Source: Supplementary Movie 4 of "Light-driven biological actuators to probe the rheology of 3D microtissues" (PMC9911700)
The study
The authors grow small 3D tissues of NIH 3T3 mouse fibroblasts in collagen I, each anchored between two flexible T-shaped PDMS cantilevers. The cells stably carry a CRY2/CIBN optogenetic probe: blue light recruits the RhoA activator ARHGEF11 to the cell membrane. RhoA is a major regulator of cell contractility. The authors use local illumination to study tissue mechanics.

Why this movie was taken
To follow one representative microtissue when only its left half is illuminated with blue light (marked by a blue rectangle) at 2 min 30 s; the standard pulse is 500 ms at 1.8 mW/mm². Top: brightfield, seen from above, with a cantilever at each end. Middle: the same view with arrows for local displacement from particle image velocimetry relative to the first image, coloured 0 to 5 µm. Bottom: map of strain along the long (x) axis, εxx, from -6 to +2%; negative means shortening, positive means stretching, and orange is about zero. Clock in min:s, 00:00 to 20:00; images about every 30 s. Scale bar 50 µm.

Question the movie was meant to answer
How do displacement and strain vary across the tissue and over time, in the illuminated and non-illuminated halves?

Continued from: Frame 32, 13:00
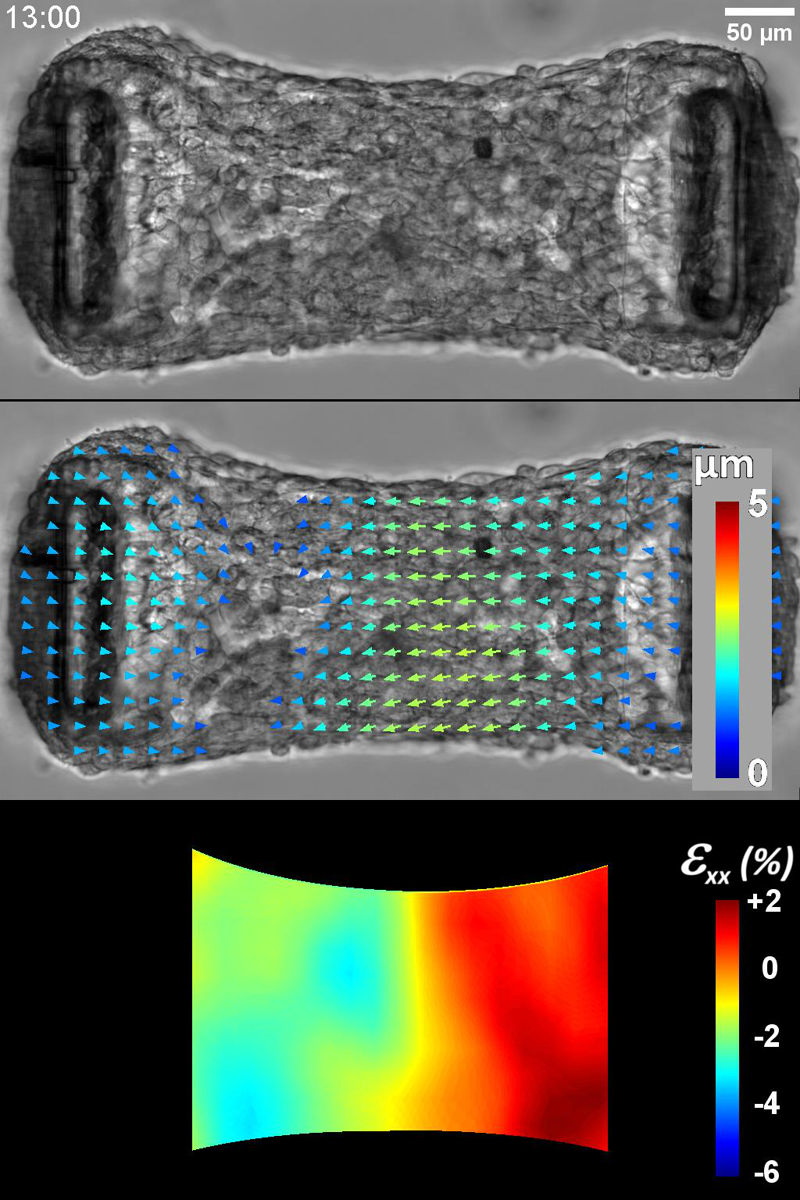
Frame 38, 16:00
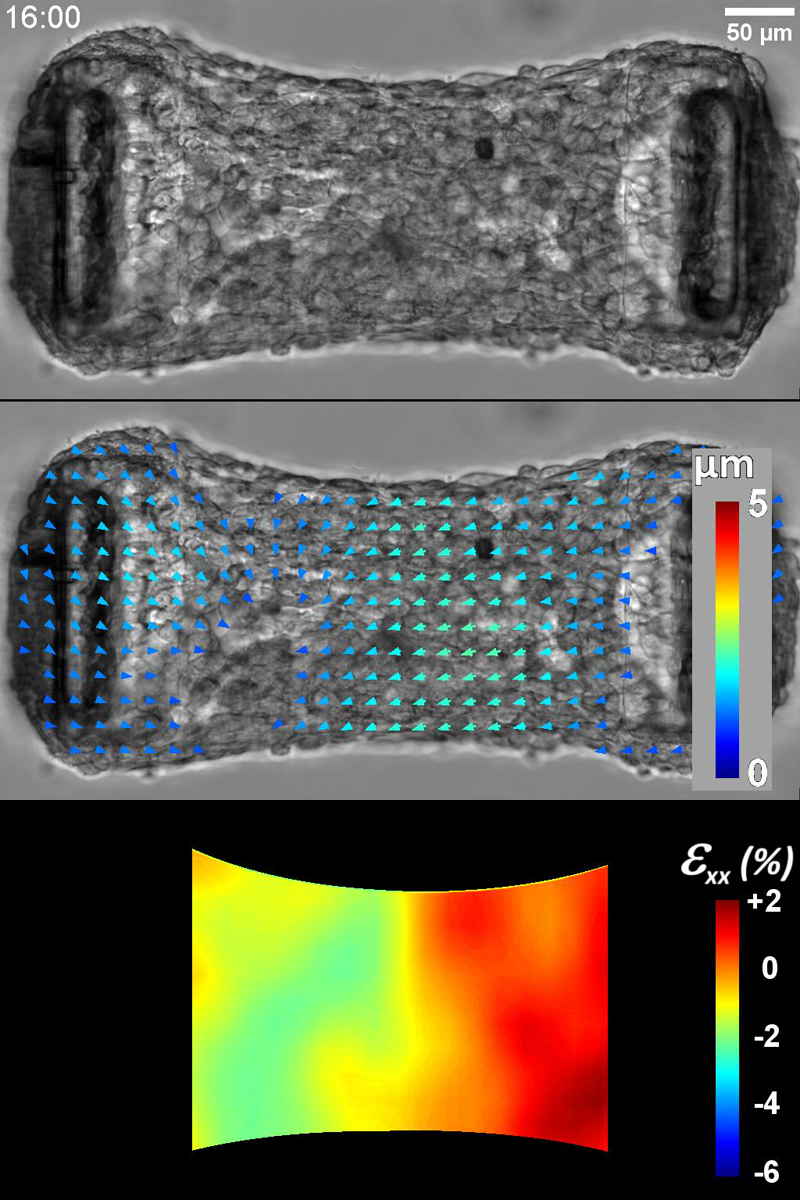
The illuminated fibroblasts have lost much of their extra contraction by 13 and a half minutes after the pulse, with shortening in their half down to about 1–2%. The most contracted patches lose most, from about 3% to about 2%, so local differences are levelling out. This smooth decline fits RhoA and myosin activity drifting back toward resting levels, probably after most CRY2–CIBN pairs have separated.

Both anchors keep unbending, to within roughly 1 µm of their starting positions along the axis, so the added tension is down to about a quarter of its maximum. A slight sideways shift, larger at the left cap (about 1.2 µm) than at the right (0.5 µm), adds to the displacement arrows but hardly to axial strain.

The unstimulated half now clearly recoils: stretch eases by about 0.3–0.4% across its middle and by about 0.1–0.2% beside the far anchor, where the deepest patch is still about 1.5%. The yielding is therefore at least partly reversible but lags well behind the load, as expected for viscoelastic collagen and cell links. Slow recovery of resting contractility there could look similar.

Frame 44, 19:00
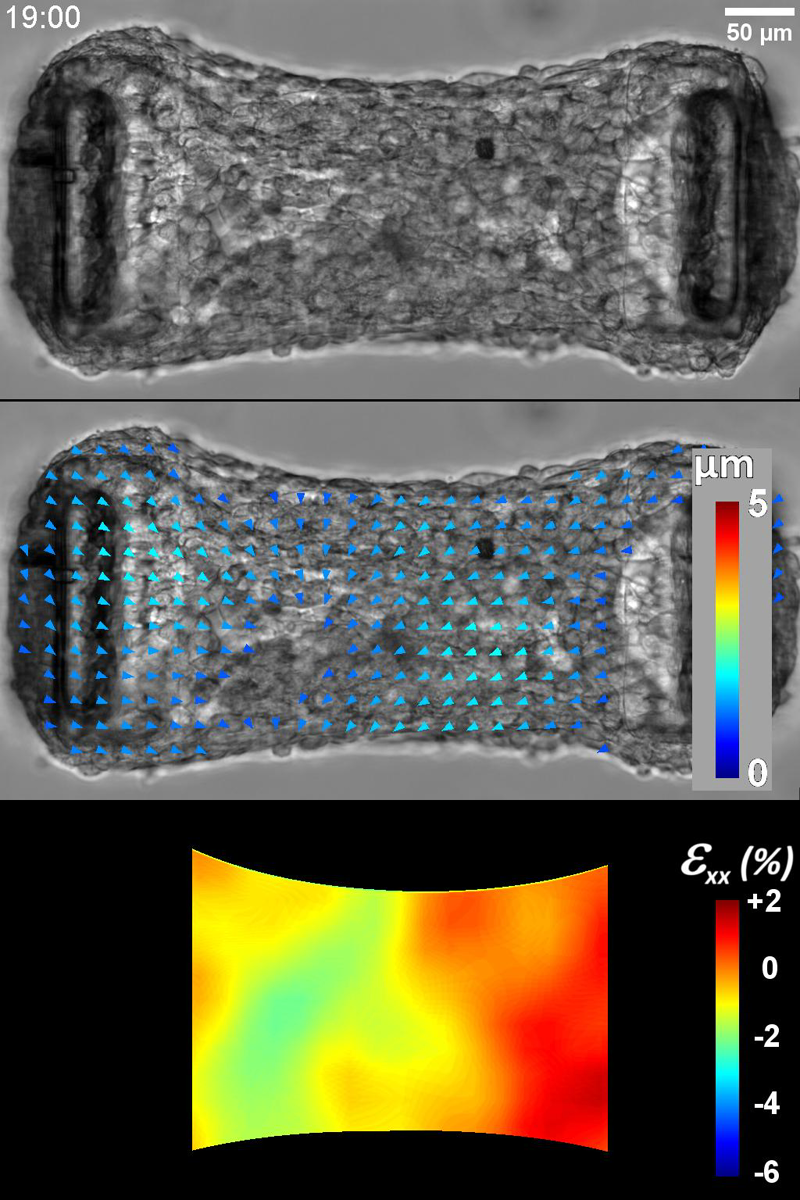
The illuminated fibroblasts are in the slow tail of relaxation, 16 and a half minutes after the pulse. Most of their half is now only about 0.5–1.5% short, while an oblique core holds near 2% and barely changes. This residue exceeds the baseline fluctuation, so recovery is incomplete. Lingering RhoA–myosin activity could sustain it, or collagen and actin may have rearranged and recoil slowly.

The unstimulated half keeps recoiling: its deepest stretch, by the far anchor, eases from about 1.5% to just over 1%, and tissue past the lower midline goes from near zero to about 0.4% short. That fits delayed viscoelastic recovery, although mild active contraction there is possible.

Tissue near the midline slides back toward the far anchor, its displacement falling from about 2 µm to about 1.5 µm. The left cap stays about 1 µm inward and slightly more than that sideways, and part of this is probably whole-tissue drift. The spacing between the caps is immune to shared drift, and it is still about 1.4 µm shorter than at rest, against 1.5 µm at 16:00. The added tension has therefore almost stopped falling while the unstimulated half is still recoiling.

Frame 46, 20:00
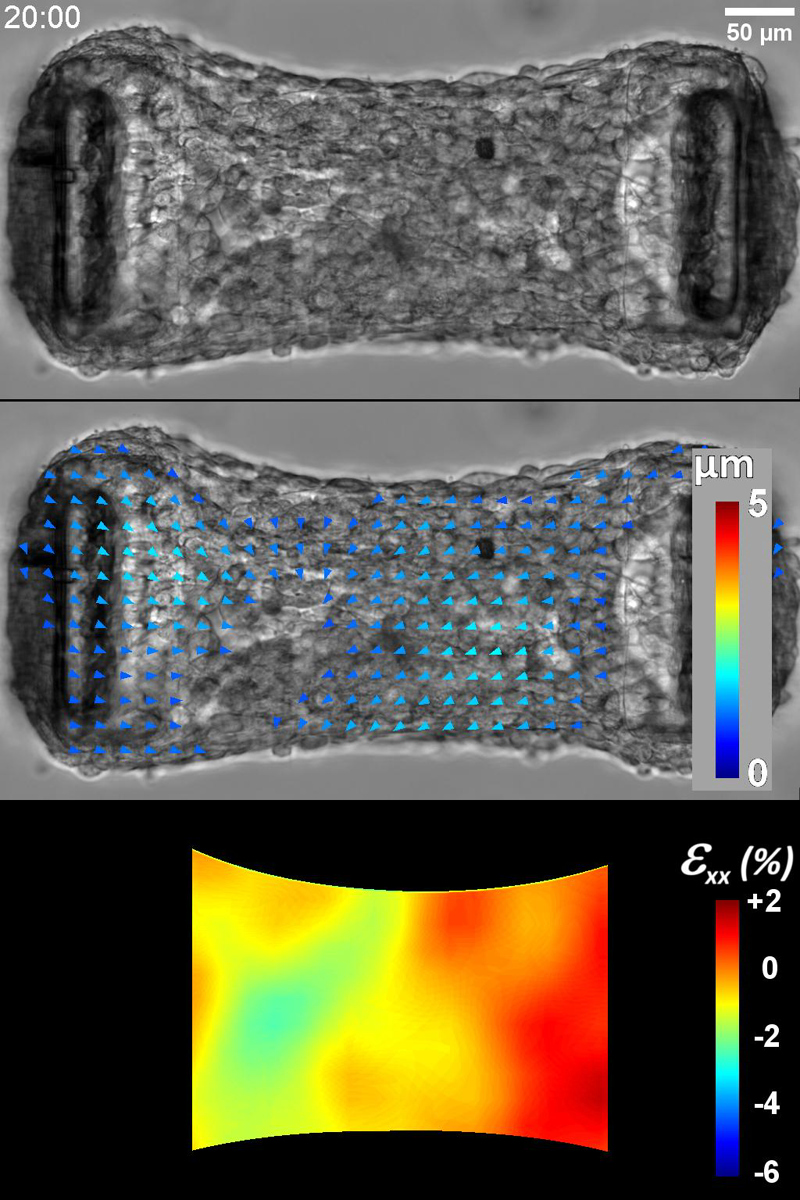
The tissue ends the recording nearly recovered but not reset: 17 and a half minutes after the pulse, relaxation has slowed to changes of a few tenths of a percent. Near the midline, shortening eases slightly, to roughly 1% or less. The caps are still about 1.3 µm closer than at rest, about a quarter of the greatest closure, so some extra tension seems to remain. The sideways offset of about 1 µm around the left cap largely persists.

The oblique core of the illuminated half stays about 2% short, or deepens very slightly, while its surroundings relax. A simple uniform decay of RhoA activity would not produce this. Stiffer neighbours, locally persistent myosin activity or rearranged collagen and actin could; strain alone cannot separate them.

The unstimulated half keeps just over 1% stretch near the far anchor, with no clear further recoil, so part of its yielding is either very slow to reverse or permanent. Throughout, strong shortening stayed on the stimulated side and in a strip just beyond it that did not advance during contraction, while the rest of the other half mostly transmitted tension and stretched, arguing against a contraction wave spreading between cells.

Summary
The NIH 3T3 fibroblasts and their collagen form a pre-tensed band whose pull is balanced by two bent cantilevers. Before the pulse this balance held, with strain within about 0.5% of zero. When blue light reached the left half at 02:30, contraction was already starting, with both ends about half a micrometre inward; the lit half shortened by 1–2% by 03:00 and by 4–5% in places by 07:00. ARHGEF11 recruitment probably activated RhoA and then myosin; neither was imaged. A strip of unlit tissue beyond the light edge shortened too, while the rest of the unstimulated half was pulled toward the contracting cells, transmitted tension to the far anchor and stretched by up to almost 2%. Cap spacing, and so tension, was extreme at about 05:30–06:30, shortening at 07:00–08:30, and stretch only from about 09:30. Tension fell by a fifth by 10:00 and nearly half of the rest by 13:00, probably as CRY2–CIBN pairs separated. Shortening faded to 1–2% by 16:00, when the stretch was clearly recoiling. At 20:00 the tissue had not fully reset: an oblique core in the stimulated half remained about 2% short, tissue near the far anchor just over 1% stretched, and the caps about 1.3 µm closer than at rest.

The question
The movie answers this clearly for this tissue. Displacement converges on a nearly still zone inside the illuminated half (03:00, 07:00). It peaks at about 4 µm some 40–80 µm past the midline, because the unstimulated half is carried as well as stretched; both caps move just under 3 µm. Strain separates left shortening from right stretch, but the border lies beyond the light edge: roughly 80 µm at 03:00, 60 at 04:30, 50 at 07:00 and 40 at 10:00. Tension, shortening and stretch peak in that order, and stretch recovers later and incompletely (16:00, 20:00). The movie only partly explains why, since RhoA and myosin are not measured, force is read only from cap positions, and slight drift blurs late displacements.

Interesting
1. The unstimulated half goes on stretching for about three minutes after tension begins to fall (07:00–10:00) and keeps most of that stretch to 13:00. Collagen and cell links may yield viscoelastically, or resting contractility may drop there. I am confident of the lag, less of its cause. Stretching tissues mechanically with and without myosin inhibition, while imaging a myosin reporter, would separate these.

2. An unlit strip next to the light edge shortens, and its outer border retreats toward the light as contraction builds (03:00–10:00). Scattered light, cells spanning the edge, map smoothing or an active response to the pull could explain it; receiver cells respond actively in epithelial pairs (PMC10511242). I am confident of the strip, not of its cause. Imaging ARHGEF11 recruitment across the edge, and mixing in probe-free cells, would test it.

3. An oblique core of the stimulated half stays about 2% short while its surroundings relax (16:00–20:00). This could be persistent myosin activity or rearranged matrix; moderate confidence, from one tissue. A RhoA biosensor, collagen imaging and late ROCK inhibition would test it: shortening that survives inhibition would point to matrix.

